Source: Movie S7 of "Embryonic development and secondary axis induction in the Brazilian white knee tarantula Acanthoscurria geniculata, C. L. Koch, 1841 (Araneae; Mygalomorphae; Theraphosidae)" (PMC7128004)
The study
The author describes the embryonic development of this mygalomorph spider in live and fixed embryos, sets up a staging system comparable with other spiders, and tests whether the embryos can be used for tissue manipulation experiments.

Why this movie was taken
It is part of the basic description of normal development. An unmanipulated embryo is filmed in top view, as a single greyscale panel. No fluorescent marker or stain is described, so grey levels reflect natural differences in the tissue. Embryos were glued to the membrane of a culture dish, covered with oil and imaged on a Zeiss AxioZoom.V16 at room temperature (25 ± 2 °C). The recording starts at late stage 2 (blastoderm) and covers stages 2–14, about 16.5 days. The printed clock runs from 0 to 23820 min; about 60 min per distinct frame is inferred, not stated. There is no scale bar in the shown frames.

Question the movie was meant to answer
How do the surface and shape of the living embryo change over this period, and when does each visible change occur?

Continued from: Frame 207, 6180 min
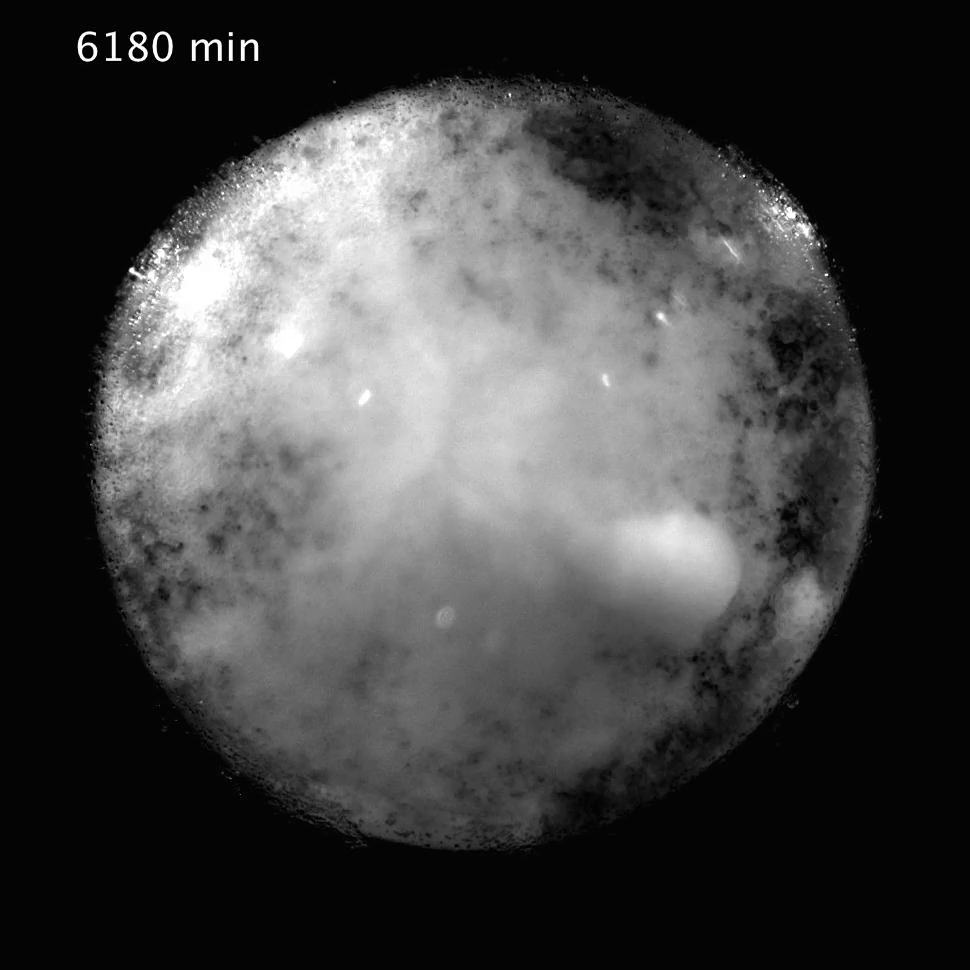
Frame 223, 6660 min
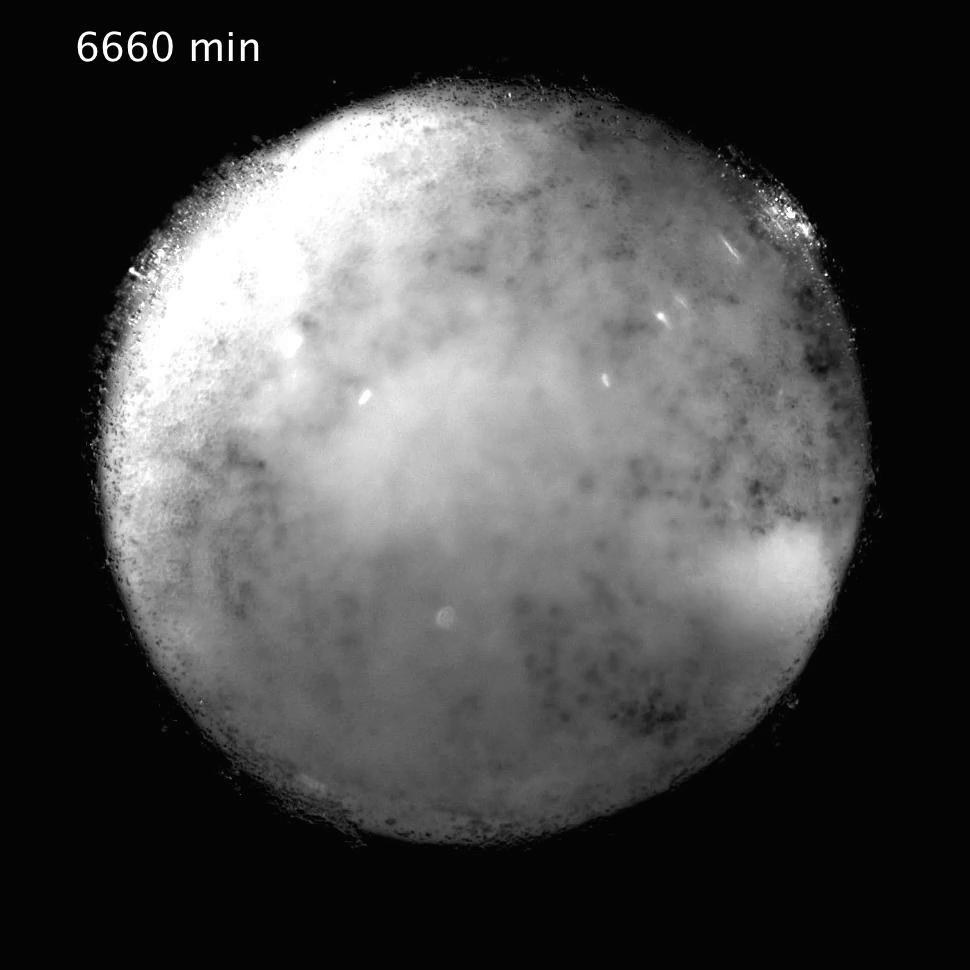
The cumulus-like mound keeps migrating and reaches the visible edge of the egg, which is not necessarily the rim of the germ disc. Its front advances steadily, by roughly another eighth of the egg's diameter in 8 h. The apparent slowing is probably just the surface curving away from view. The mottled tissue on the opposite flank barely shifts, so rotation of the whole embryo is unlikely.

The pale layer spreads with it: the clump ahead blends into the layer by about 6420 min, and dark globule patches along this flank shrink toward the edge or are veiled by 6600 min. Margin and mound now move outward together, so tissue flow may contribute more than I suggested at 6180 min.

Behind and beside the mound, small dark gaps open from about 6480 min, while the bright centre shrinks. Blastoderm cells may be thinning or spreading outward there. The mound's smooth front turns granular by 6600 min, perhaps as its cells loosen, though oblique viewing could do this. No opening of the disc is visible.

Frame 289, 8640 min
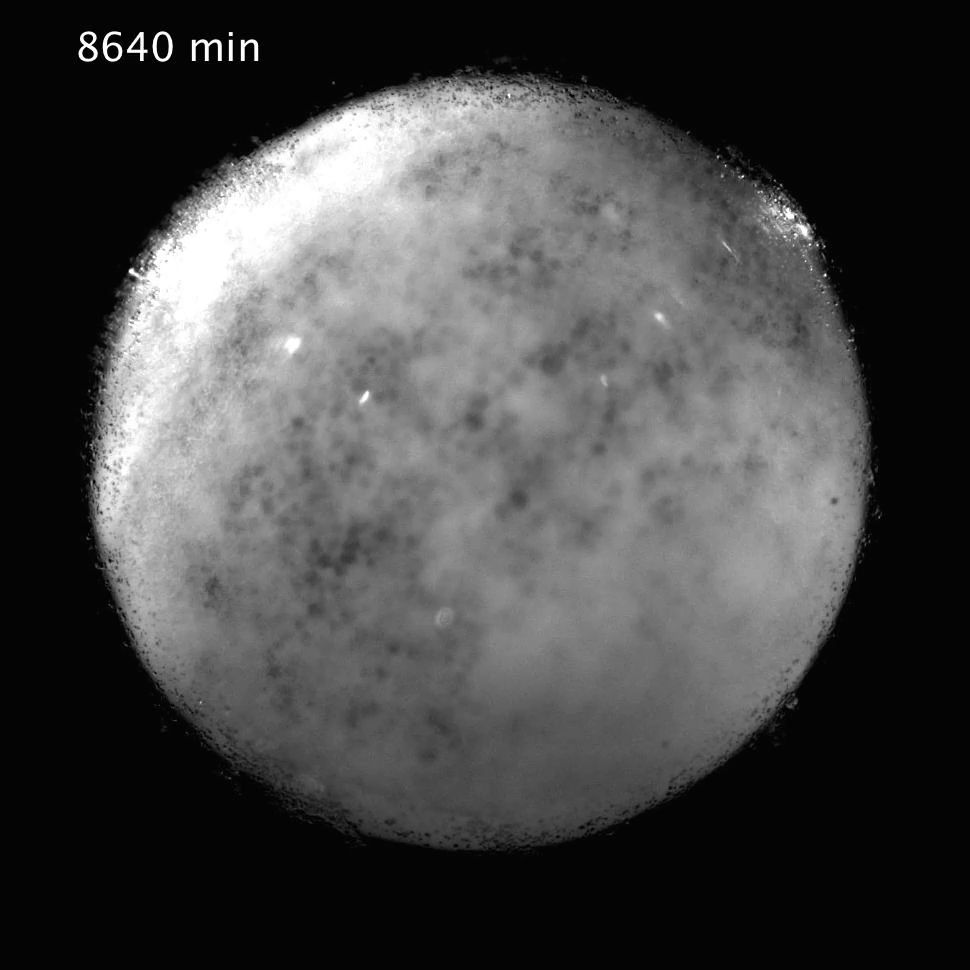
The embryo loses its compact mound and exposes a yolk-rich sector where it had been, which probably marks the start of germ-disc opening. By 6960 min the mound is a pale crescent along the visible edge, and by 7320 min none remains recognisable, through dispersal or passage out of view. Dark polygonal globules appear behind it from 6960 min and form a broad band by 7320 min. In *Parasteatoda*, dorsal cells flatten into a thin extra-embryonic field after cumulus arrival, and similar thinning here would expose yolk.

That opening does not stay in view. After 7680 min the band narrows toward the edge and is mostly veiled by 8280 min, while pale tissue becomes concentrated on this flank and globules emerge across the centre and opposite flank. The membrane specks stay fixed. The field therefore seems to shift toward the cumulus side, by tissue flow during germ-band formation or by rotation of the embryo within its membranes; local thickening and thinning could also contribute. No segments are visible.

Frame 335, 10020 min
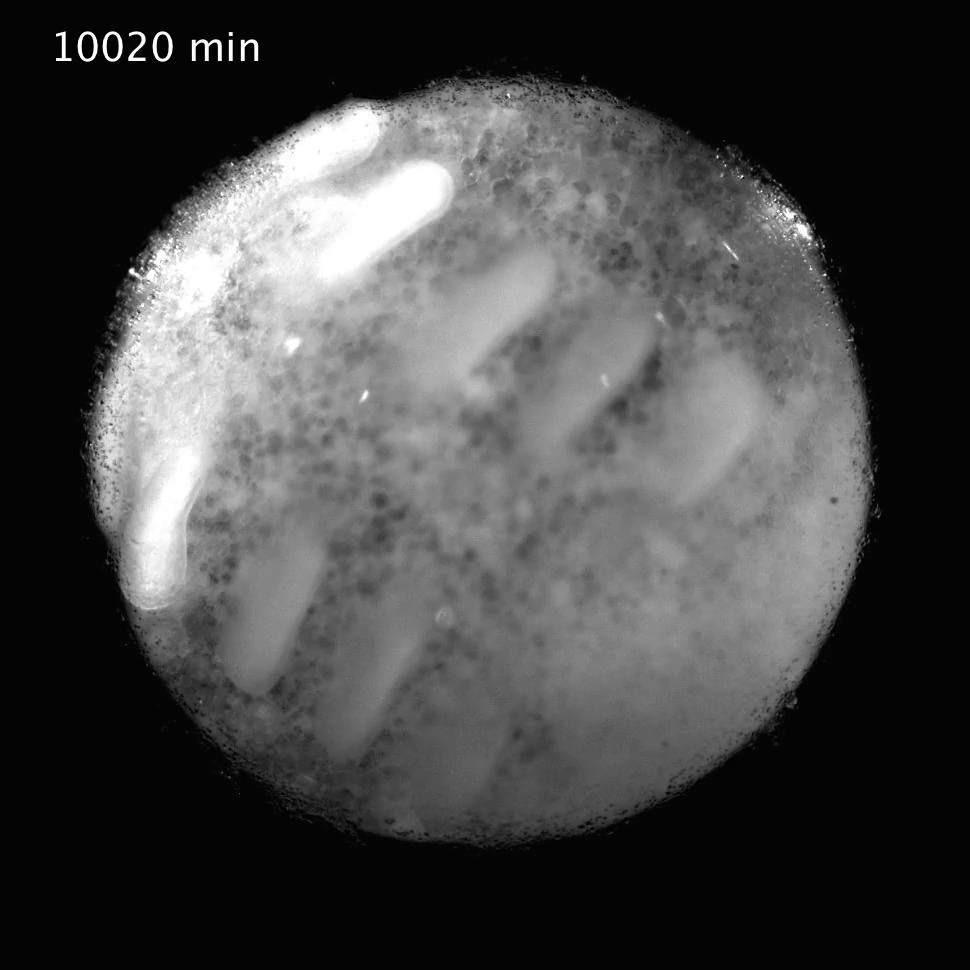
The embryo now shows a segmented body plan: its pale tissue resolves into two rows of serial blocks, probably the left and right halves of germ-band segments, with limb buds possibly starting on them. Faint bands separated by yolk globules appear by about 9120–9360 min. They sharpen quickly by 9600 min into bars whose rounded ends point away from the gap between the rows, and their contours become crisper by 10020 min. Cells are probably crowding and stacking within each unit while the tissue between thins, exposing yolk.

The globule-filled gap between the rows is probably the ventral midline, covered by only a thin sheet, so the halves may already be separated. Without a marker, I cannot tell head from tail or name the segments.

Both rows extend onto the flank where the cumulus disappeared, which strengthens the case for tissue displacement or embryo rotation. That flank of the egg should therefore no longer be equated with dorsal, as I suggested at 6180 min.

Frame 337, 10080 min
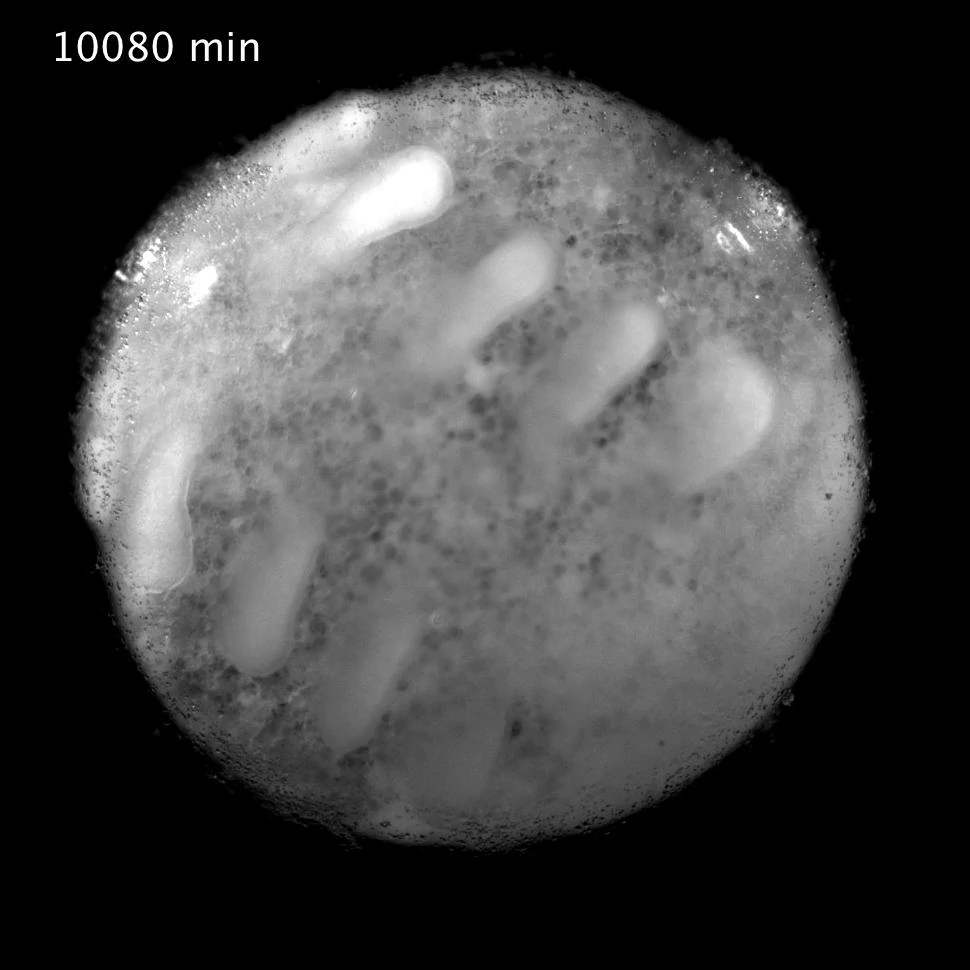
The embryo keeps the same segmental layout over this hour, but the ends of its serial blocks that face away from the midline now look more like raised limb buds. In the row with the clearest blocks, these ends are rounded, bright knobs, while their bases fade into the surrounding tissue. Crowded ectoderm and mesoderm bulging outward would scatter light this way. That row has about five units, which could be the pedipalp and four walking legs, but their identity remains a guess.

Most blocks also shift slightly in the same direction, and the membrane specks do not move with them by the same amount. The embryo may therefore have slid or turned a little within its membranes.

How much the buds grew in this hour is uncertain: lighting and focus changed abruptly, dimming the glare on one flank and altering the specks. The midline gap has not clearly widened, so inversion cannot be read here.

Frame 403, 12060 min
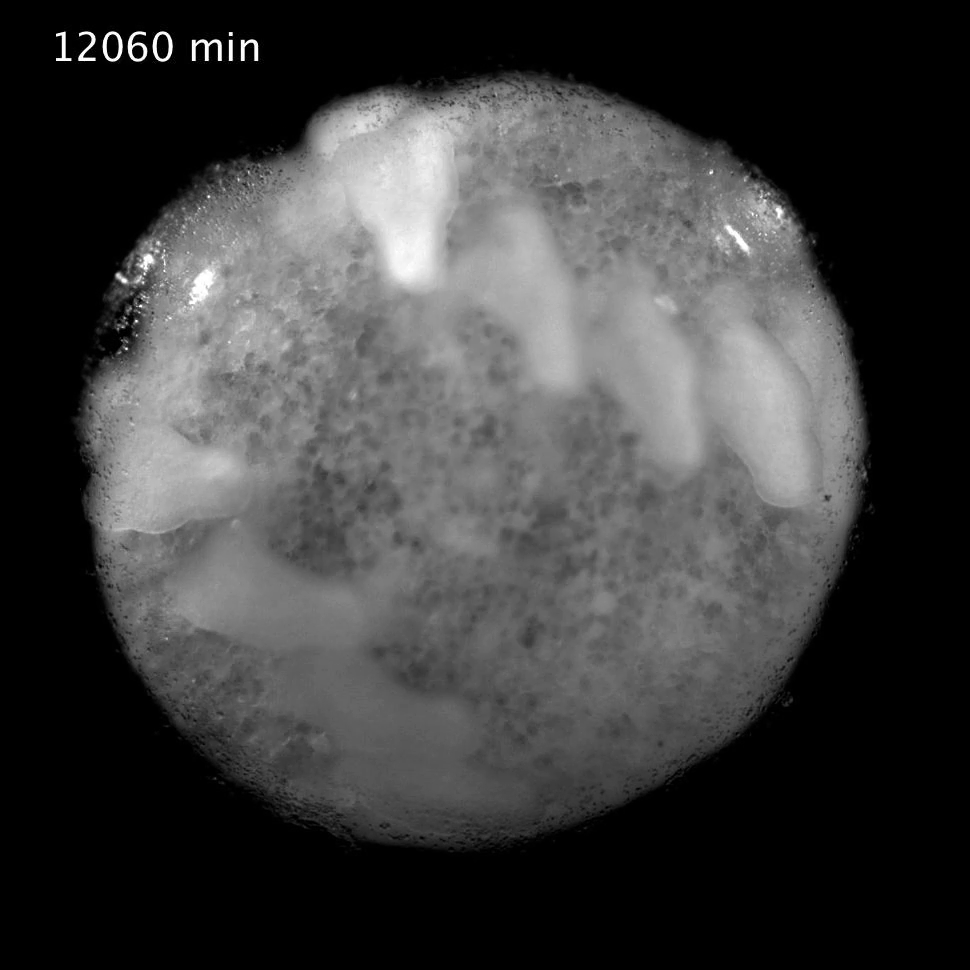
The embryo is now growing true limb buds, and they extend over the yolk-filled gap between its two rows. Each elongated block shortens and broadens at its outer end by 10440 min, then becomes triangular by 10740 min. From 11040 min the corner facing the gap sharpens and lengthens, giving tapering projections by 12060 min. These tips emerge from the opposite side to the rounded outer ends, so those ends were not the limb tips, as I suggested at 10080 min; they now look more like bases.

Ectoderm with a mesodermal core is probably proliferating and elongating there; in other spiders, *Distal-less* is needed for distal limb formation. Limbs in both rows point inward and lean toward the same end of the body, possibly posterior. Ventrally folding legs are usual in spiders, which supports reading the gap as ventral.

The blocks' inner parts fade by about 11040 min, exposing more yolk. Tissue may be withdrawing laterally or thinning, but the limb bases have not clearly moved apart, so inversion remains uncertain.

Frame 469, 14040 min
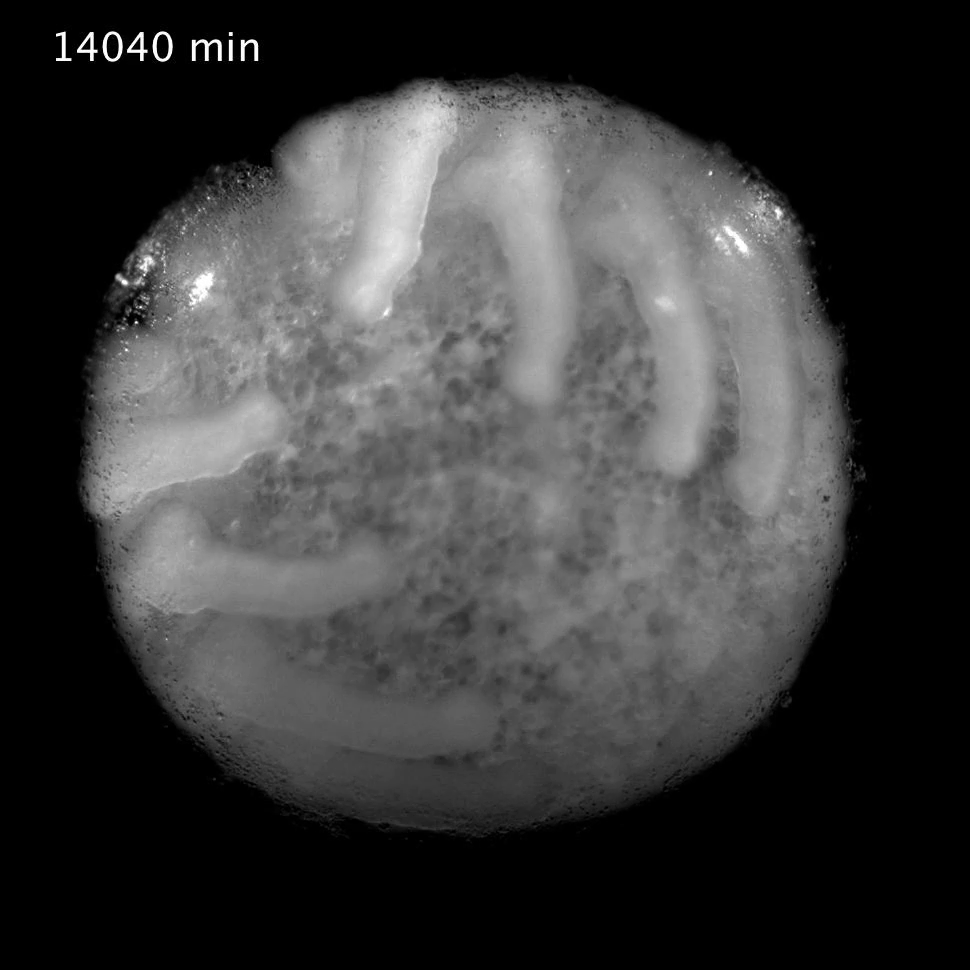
The embryo is transforming its limb projections into long legs while their bases move away from the ventral midline, which now favours inversion over the uncertainty I left at 12060 min. In the row with the clearest limbs, the tips stay at nearly the same depth over the yolk, but the bases retreat toward the egg's edge, mostly by 13380 min. Each leg therefore lengthens largely from its body side, as the body halves probably slide apart while limb tissue keeps growing.

The legs become slender and nearly cylindrical by about 13080 min, and several then bend near the base, suggesting early proximal–distal subdivision. The scalloped edge of the brightest leg could be shallow joint furrows or a loosening cuticle; no clear joints are visible.

The leg in each row closest to the notch in the egg outline swings toward that notch, so the shared lean I described at 12060 min does not persist and is weak evidence for posterior.

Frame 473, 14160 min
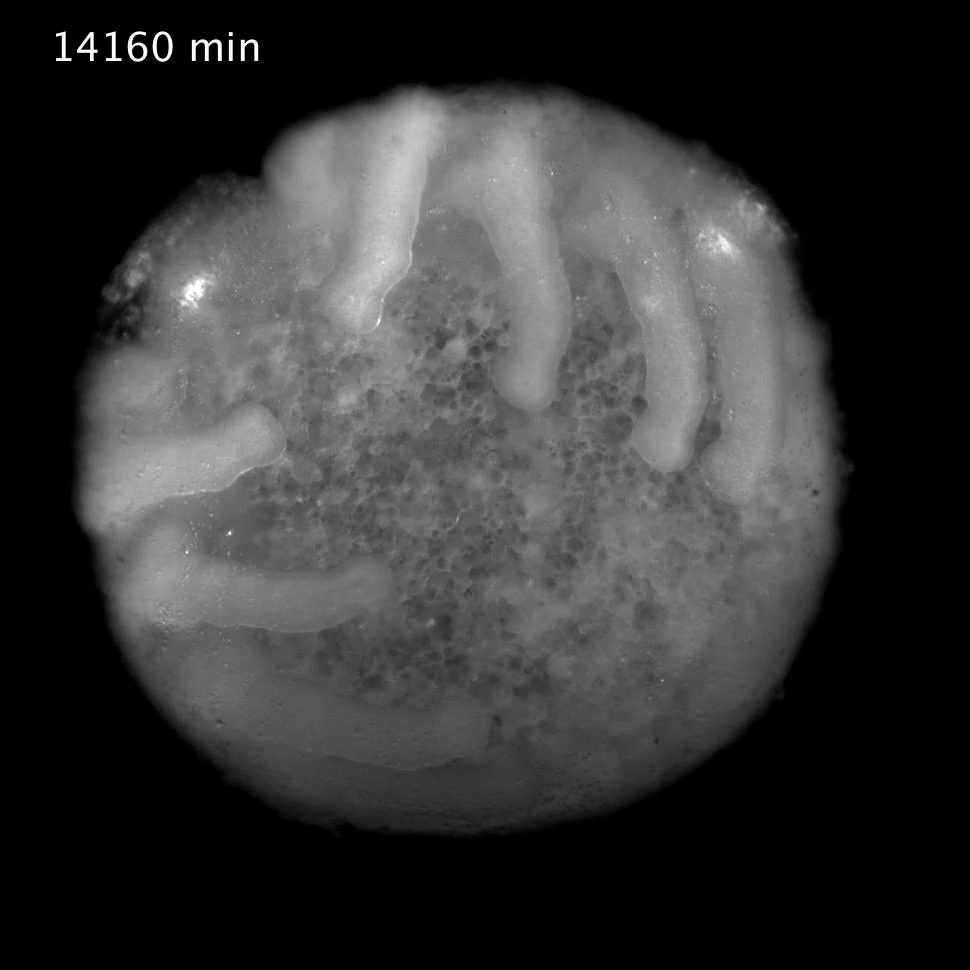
The embryo is probably continuing to pattern its legs from base to tip, but it changes little in these two hours. Several legs now end in a blunter, slightly swollen tip set off by a shallow waist, clearest in the legs of the better-seen row farther from the notch. Their sides also undulate gently. This could be the distal segment starting to separate from the shaft; in the spider *Cupiennius*, Notch signalling is needed for leg segmentation and joint formation. No true joint crosses a leg, and sharper focus probably reveals some of this relief and the yolk globules.

The legs shift in a way that fits a small turn of the whole embryo: one row moves slightly one way, the far legs of the other row the opposite way, and the notch moves too. I therefore would not count these displacements as further inversion, since the leg bases show no clear extra separation. The ventral yolk remains broadly exposed between the rows.

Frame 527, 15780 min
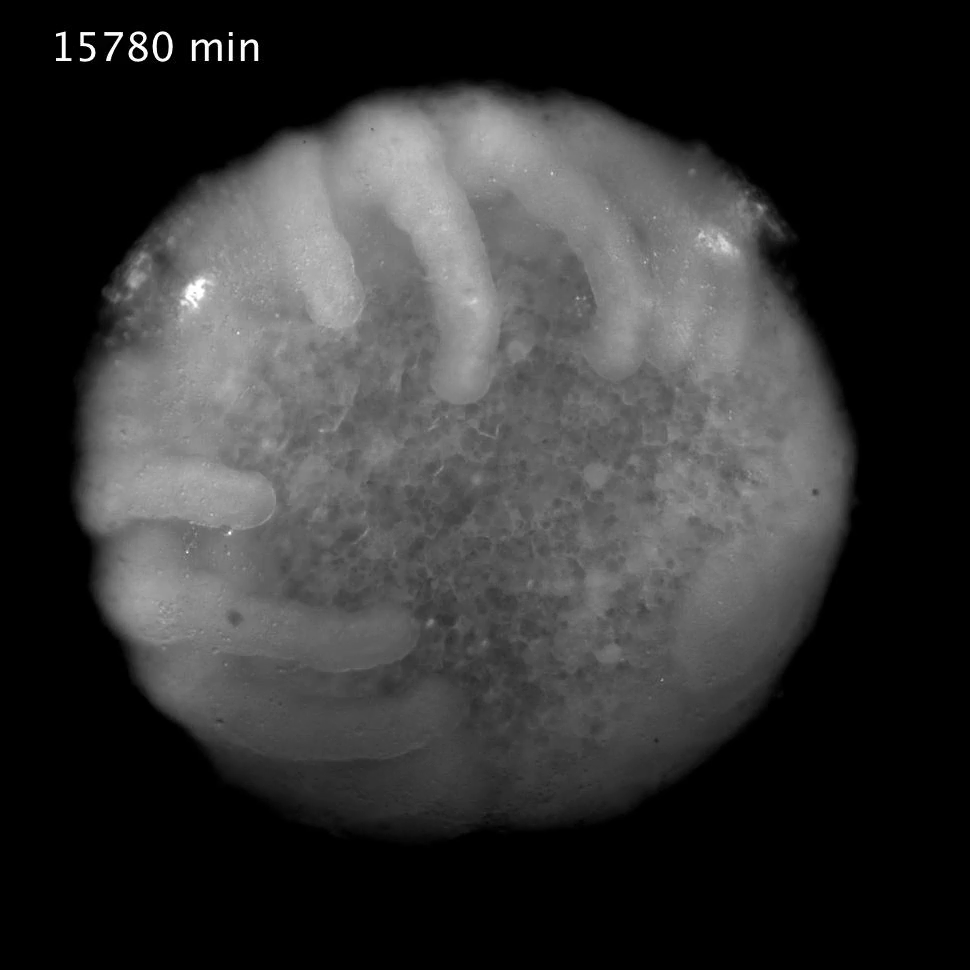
The embryo's two body halves move farther apart, which strengthens the case for inversion, while the embryo probably also rolls within its membranes. Both rows of legs travel away from the notch, while the bright membrane specks stay fixed and a pale yolk globule beside one leg drifts the same way but less far. Rolling alone would not easily do this: the tips of apparently matching legs separate across the body axis by roughly three-quarters, exposing more ventral yolk between them. Tissue in the flanks is probably shifting dorsally and carrying the legs with it, although foreshortening makes this figure approximate.

A further appendage emerges in each row as the notch fills, clearly by about 15000 min, and extends by 15780 min. This pair looks shorter than its neighbours. They could be pedipalps, making that end anterior, but foreshortening leaves this open. Farther along, legs crowd together at the embryo's edge.

The tip waists and scalloped leg edge smooth out by 15780 min, so I would withdraw them as evidence of joint formation.

